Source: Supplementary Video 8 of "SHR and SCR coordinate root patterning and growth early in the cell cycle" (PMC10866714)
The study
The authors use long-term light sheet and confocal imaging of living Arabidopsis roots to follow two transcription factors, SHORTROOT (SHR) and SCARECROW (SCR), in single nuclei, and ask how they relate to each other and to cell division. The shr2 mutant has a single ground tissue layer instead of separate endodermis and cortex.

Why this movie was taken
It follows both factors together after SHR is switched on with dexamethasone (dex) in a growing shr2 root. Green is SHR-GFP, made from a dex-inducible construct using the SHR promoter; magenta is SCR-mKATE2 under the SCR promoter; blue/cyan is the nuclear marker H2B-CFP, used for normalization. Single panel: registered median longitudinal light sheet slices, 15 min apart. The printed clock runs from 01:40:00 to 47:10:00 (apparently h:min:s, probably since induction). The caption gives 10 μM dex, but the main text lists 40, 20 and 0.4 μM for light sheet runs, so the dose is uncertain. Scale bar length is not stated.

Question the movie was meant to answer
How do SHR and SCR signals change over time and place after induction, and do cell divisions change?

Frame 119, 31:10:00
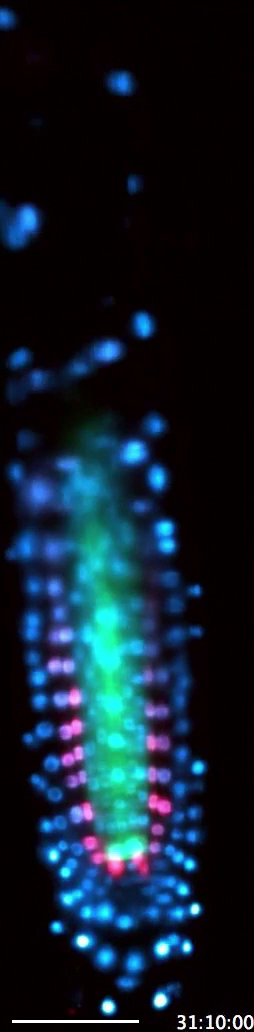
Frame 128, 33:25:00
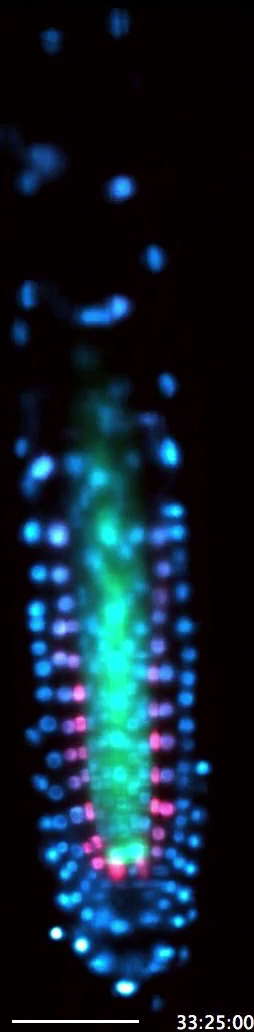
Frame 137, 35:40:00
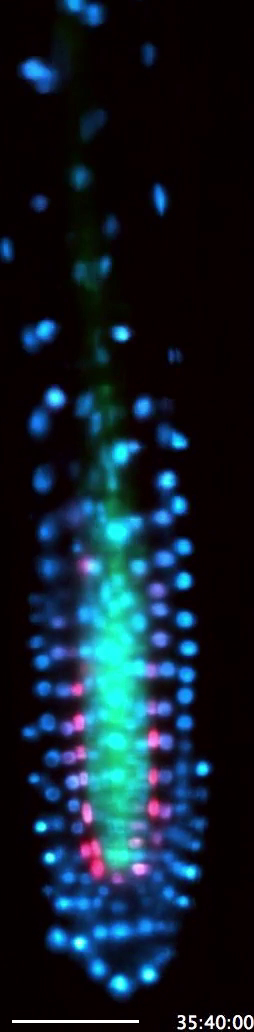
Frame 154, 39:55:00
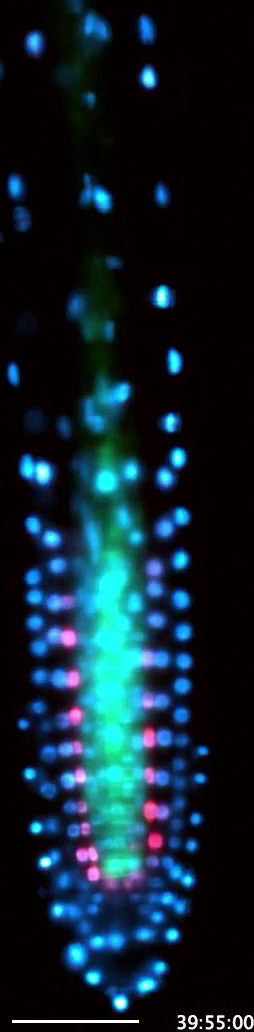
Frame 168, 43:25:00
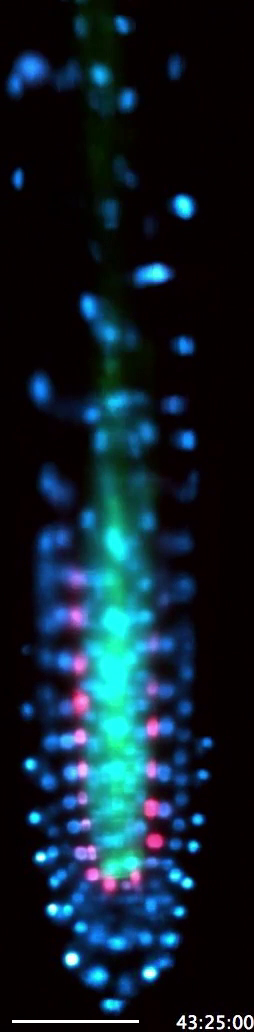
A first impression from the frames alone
Two daughters of an initial-like cell diverge in SCR along the root axis, and the niche-side one goes dim. Seen: at 28:25 two SCR-mKATE2 nuclei lie stacked. In later close-ups the nucleus touching the niche becomes pale lavender (about 31:10 to 33:25) and stays faint violet to blue to the end. The nucleus above becomes one of the most SCR-rich in view by about 39:10 and then divides lengthwise at 44:10. Established: a wild-type ground tissue initial is expected to express SCR, and an inner-outer SCR difference is known after the lengthwise division. Inference: a divergence appears along the axis without a lengthwise division, and the cell in the initial position loses SCR. This weakens the simple reading that a normal initial was rebuilt. SCR self-activation could push one sister high and let the other fall, or the niche-side cell may contact less SHR-supplying stele. Identity across the tilt near 35:00 is uncertain, so the dim cell could be a different cell.

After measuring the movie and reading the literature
One niche-side root cell dims, sister brightens
In one of two visible cell files of one repaired Arabidopsis root, the cell beside the stem-cell centre ended up faint in the regulator SCARECROW while the cell above it, probably its sister, became very bright and split lengthwise; most of the difference appeared while the root was tilted, so the sister identity is likely but unproven, and the opposite file did not do this.

The test this claim most needs, following both nuclei in three dimensions through the tilt of frames 132-150, cannot be run on this one-plane movie. The within-root comparison came out split: of two niche-side cells, one dims and one stays bright.

What is seen is this. The lowest ground-tissue cell on the right flank divides crosswise at 27:55-28:10. The two daughters start with equal displayed SCR red, 166 and 167. Over six hours the lower loses slightly more red than the upper, 136 against 150. Normalizing to blue makes that drift clear with one tracker and not significant with another. Two other sister pairs drift by as much, one the same way and one the opposite way. The early divergence is therefore ordinary in size.

The root then tilts and other SCR-positive nuclei enter the plane. A dim nucleus remains traceable at the lower position, and two bands continue in the kymograph. After the tilt the contrast is large: red-to-blue about 1.6 above, and 0.5 falling to 0.4 below. SCR-free nuclei read 0.15-0.21, so the lower cell is faint rather than empty. The upper cell divides lengthwise near 44:10; the lower has not visibly divided by the end. The lower cell's value fits its earlier trend. The upper cell's rise does not, and comes as the plane returns. Identity is likely, not shown.

On the left, the niche-side cell of a similarly stacked pair stays bright to the end while its upper neighbour divides lengthwise at frame 124. In the native-promoter movie the nucleus on the niche side of the boxed cell is at least as bright in all seven sampled frames, near the display ceiling. The static SCR reconstruction has some dim niche-end nuclei, without lineage.

The paper already describes sisters reaching different SCR levels before formative division, in 16 pairs from 10 roots. Its Fig. 2c appears to print this contrast at 40 h without comment. Position-1 cells were removed from its analyses after dividing late and in only about half of cases, so the niche-side case is not quantified there.

I conclude that a late bright-above, dim-below contrast is real in one file, and that it is most likely ordinary sister heterogeneity. That the dim cell is a failed initial, and that SCR self-activation or stele contact is the cause, are untested. Three-dimensional tracks of the excluded position-1 cells across the nine fully induced roots would decide whether this recurs.

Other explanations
1. Cell swap at the tilt: about 25%. For: other SCR nuclei enter the plane and the upper cell goes from 0.65 to 1.6 as it returns. Against: continuous kymograph bands, a traceable lower nucleus, matching decline trend.
2. Optical or display artefact (depth, focus, GFP/CFP spill raising blue near the niche): about 10%. For: the left niche-side nucleus also swings from R/B 1.0 to 2.0 and back with the tilt; the lower cell has more blue and green. Against: after the tilt red is near 80 versus 235 about 20 px apart in the same frame, and the printed SCR-only panel shows the same contrast.
3. Position effect, niche-side cells systematically low: about 10-15%, overlapping the main account. For: dim niche-end nuclei in Video 6; position-1 cells divide later and less often. Against: left niche-side cell bright; Video 11, where the nucleus below the boxed one reads 205-236 against 185-231 (177 at frame 90), near display ceiling.
4. The dim cell was never, or is no longer, a ground-tissue initial: about 10%. No outlines; cannot be tested.

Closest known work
Nearest: PMC10866714 (source; opened in part). Same: unequal SCR between sisters of a transverse division before formative division. Differs: the example pair lies higher in the file, and niche-adjacent cells were dropped. Left as new: one niche-side instance in which only the upper cell is seen to divide formatively.
PMC3841101 (opened at passages): after induced QC divisions (RBR knock-down), SCR:YFP is lost in the rootward and kept in the shootward daughter; same axial polarity, different cell type and fate.
PMC10095808 (opened at passages): model of CEI divisions; no sister comparison seen.
PMC4946880 (opened at passages): SHR-SCR complexes; no daughter tracking seen.
PMC6446972 (not opened, search opening only): niche division intervals.

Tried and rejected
- Claim of a clear normalized divergence before the tilt: withdrawn; the R/B slope changed with tracker settings. Only the red-only drift is stable, and other pairs drift as much.
- Unmixing SCR from H2B: denominator collapses in strongly magenta nuclei; simple R/B and raw red used.
- Forward tracking of the lower cell through the tilt stuck and drifted onto the upper cell; backward track plus kymograph used.
- SHR in each sister: green is dominated by H2B display colour and stele glow; not measured.
- First Video 11 peak finding was contaminated by labels; replaced by box-anchored readings, limited by near-ceiling values and assumed cell identity.
- Repeated frames: none found; smallest inter-frame difference 3.56, median 6.17.
- Video 7: single files cannot be separated.

